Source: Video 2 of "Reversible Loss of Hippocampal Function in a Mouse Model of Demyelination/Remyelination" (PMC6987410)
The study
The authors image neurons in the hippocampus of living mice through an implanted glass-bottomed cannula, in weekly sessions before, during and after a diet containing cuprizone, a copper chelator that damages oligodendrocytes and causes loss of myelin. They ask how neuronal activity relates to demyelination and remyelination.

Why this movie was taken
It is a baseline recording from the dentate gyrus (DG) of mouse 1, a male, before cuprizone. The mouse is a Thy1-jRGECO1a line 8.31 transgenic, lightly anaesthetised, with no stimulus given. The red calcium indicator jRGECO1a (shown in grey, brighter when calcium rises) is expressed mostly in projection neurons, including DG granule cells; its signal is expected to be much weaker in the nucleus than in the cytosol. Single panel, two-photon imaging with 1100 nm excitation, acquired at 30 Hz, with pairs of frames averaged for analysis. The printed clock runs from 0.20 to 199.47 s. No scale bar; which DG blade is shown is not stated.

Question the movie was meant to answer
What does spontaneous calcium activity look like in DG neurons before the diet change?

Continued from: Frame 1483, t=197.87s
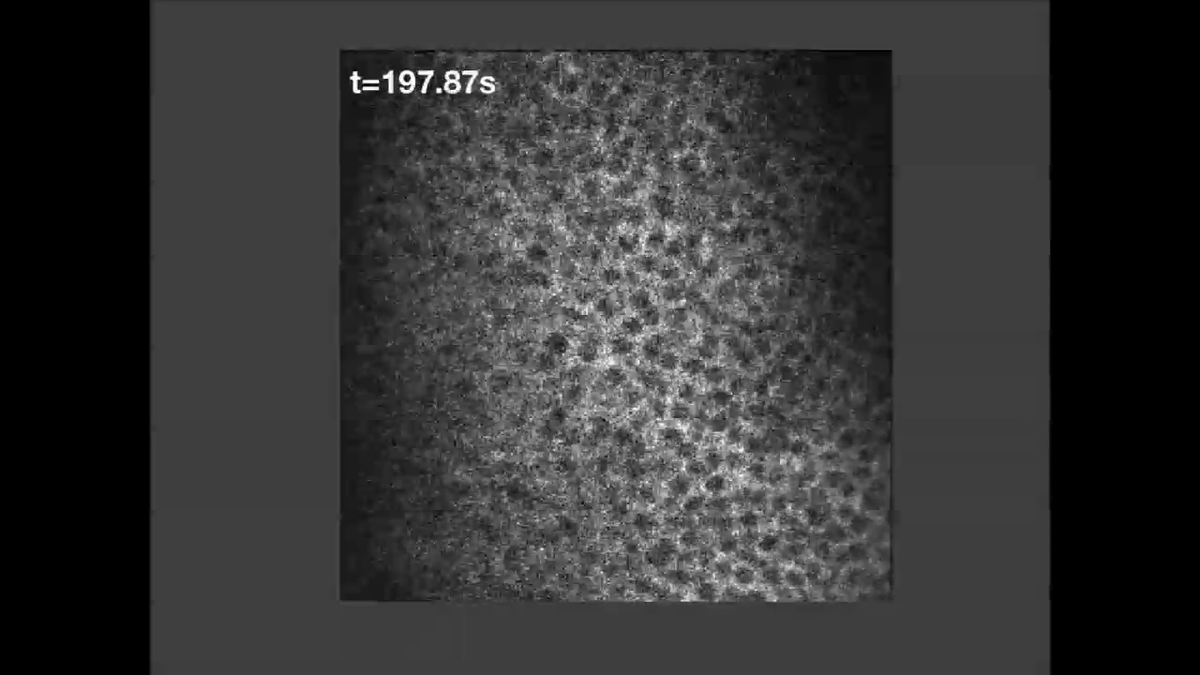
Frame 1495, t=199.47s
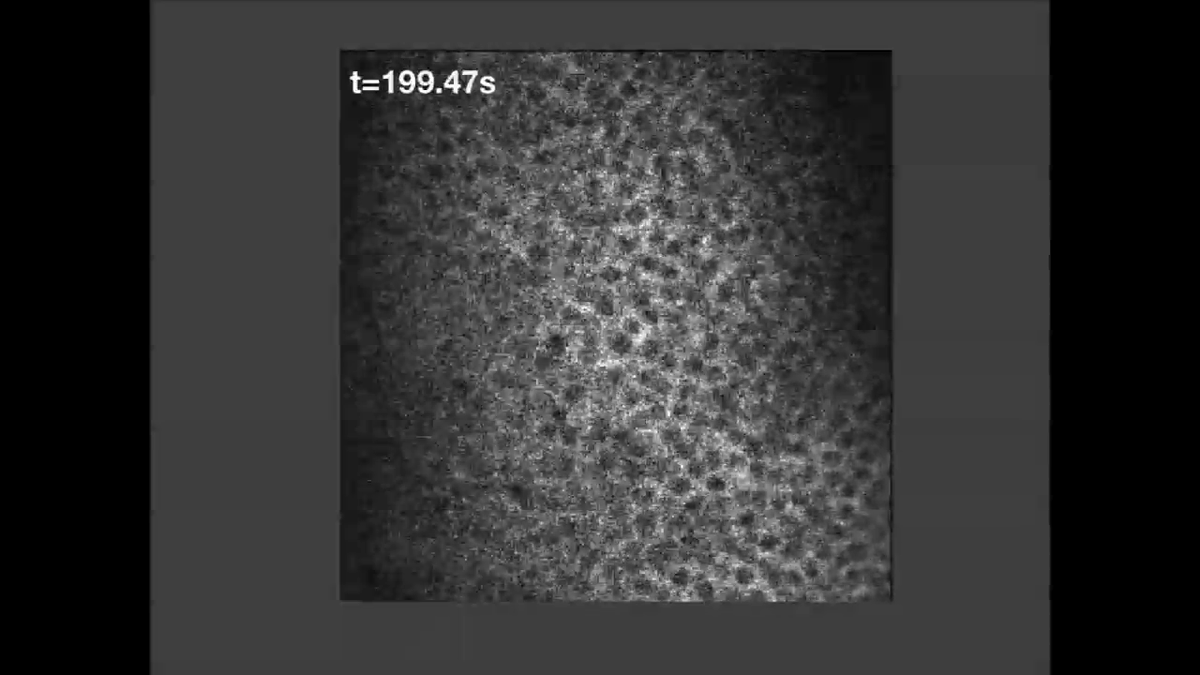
The granule cell layer produces one more small cluster of activity, and one of its strongest earlier cells is lighting up again as the recording stops. By 198.27 s a mid-band soma shows a weak cytosolic ring around its nucleus, brighter on one side, a compact spot lights up many cells away toward the field's edge, and a strand deeper in the band brightens. The ring and the spot were at baseline 0.4 s earlier. At 198.67 s the ring is weaker while the spot remains, perhaps a soma edge with a neurite. None stands out at 199.07 s, so each probably reflects a spike or short burst whose calcium was quickly cleared or buffered.

At 199.47 s cytosol brightens on one side of a mid-band nucleus. The rise is weak, but its place and shape match the cell that formed the intense ring at 34.47 s, so that cell has probably begun to fire again after a silence of well over two minutes.

Distant sites again rise together across resting somata, which fits loosely shared input or chance better than local spread.

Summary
Dentate granule cells sit almost wall to wall, with jRGECO1a in thin cytosol around dark discs that are probably nuclei. From other work, strong feedforward and feedback inhibition keeps most of them silent (PMC12697386). Here the layer began at rest (0.20 s), and scattered cells then raised calcium in turn, probably through spikes or short bursts. About 80 clear transients stand out in 200 s, at roughly 60 sites among some 350 visible nuclei. Rings of cytosolic calcium are clearest at 9.7, 23.27, 28.47, 34.47, 67.7, 80.13, 96.53, 150.2 and 177 s, with compact spots, either soma edges or neurites, between them. Most transients faded within 1–2 s as calcium was extruded or buffered; the stronger ones stayed above half their peak for more than a second (9.7, 26, 34.5 and 80 s), which suggests bursts. About a third of the sites fired more than once; the ring cell of 9.7 s, for instance, fired again at 23.27 s. Distant sites often rose nearly together, most of all between 115.8 and 118.6 s. Firing was rarest from about 36 to 67 s and from 184 to 195 s. At 199.47 s the mesh was again mostly at rest, with no lasting calcium rise.

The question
The movie answers the question in large part. Before cuprizone, spontaneous activity in this field is sparse: one to a few granule cells brighten briefly while most stay at baseline. The 34.47 s frame shows this best, with an intense ring among resting somata; 23.27 and 80.13 s agree, 116–117 s shows a cluster, and 0.20 and 183.87 s show the resting state. Events are bunched in time more than randomly timed events would be, come partly from the same cells, and form no visible travelling wave. Near neighbours are occasionally active together (96.53 s). Counts here are of visible sites, not segmented cells, and give no spike numbers. One anaesthetised mouse cannot represent the awake state or other animals, and nothing here tests demyelination.

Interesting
1. Distant cells rise within about a second of each other, with resting cells between (about 24, 67.5, 116–118, 177 and 198.3 s). Counted against randomly placed times, transients are clustered, more weakly so for the strongest events after 25 s. In awake, immobile mice, granule cells form sparse synchronous events linked to entorhinal input (PMC7987346), so shared input is plausible here. Confidence is moderate for clustering, low for its cause. Full-rate traces with entorhinal recordings would test it.

2. A small set of cells fires repeatedly. Deep in the band one cell lights up at about 8.5, 79.3, 96.5, 125.4, 127.8, 167.5 and 180.5 s, and another at 28.5, 48.9 and 150.2 s. That explains much of the brightness that keeps returning there, since the region is no brighter at rest than mid-band. I am fairly sure of the repeats, not of why: intrinsic excitability, cell age or stronger input could each do it. Longer awake recordings with birth-dating and patch recording of the repeaters would separate these.

3. Strong rings have bright strands or spots nearby (23.27, 34.47 s). At 23.27 s these are probably other cells: the strand was silent when the same ring lit up at 9.7 s, and the spot with a tail fired without the ring at 114.6 and 150.2 s. At 34.47 s a neurite remains possible. Confidence is moderate for 23.27 s and low for 34.47 s. Fast volumetric imaging with sparse labelling would trace their origin.

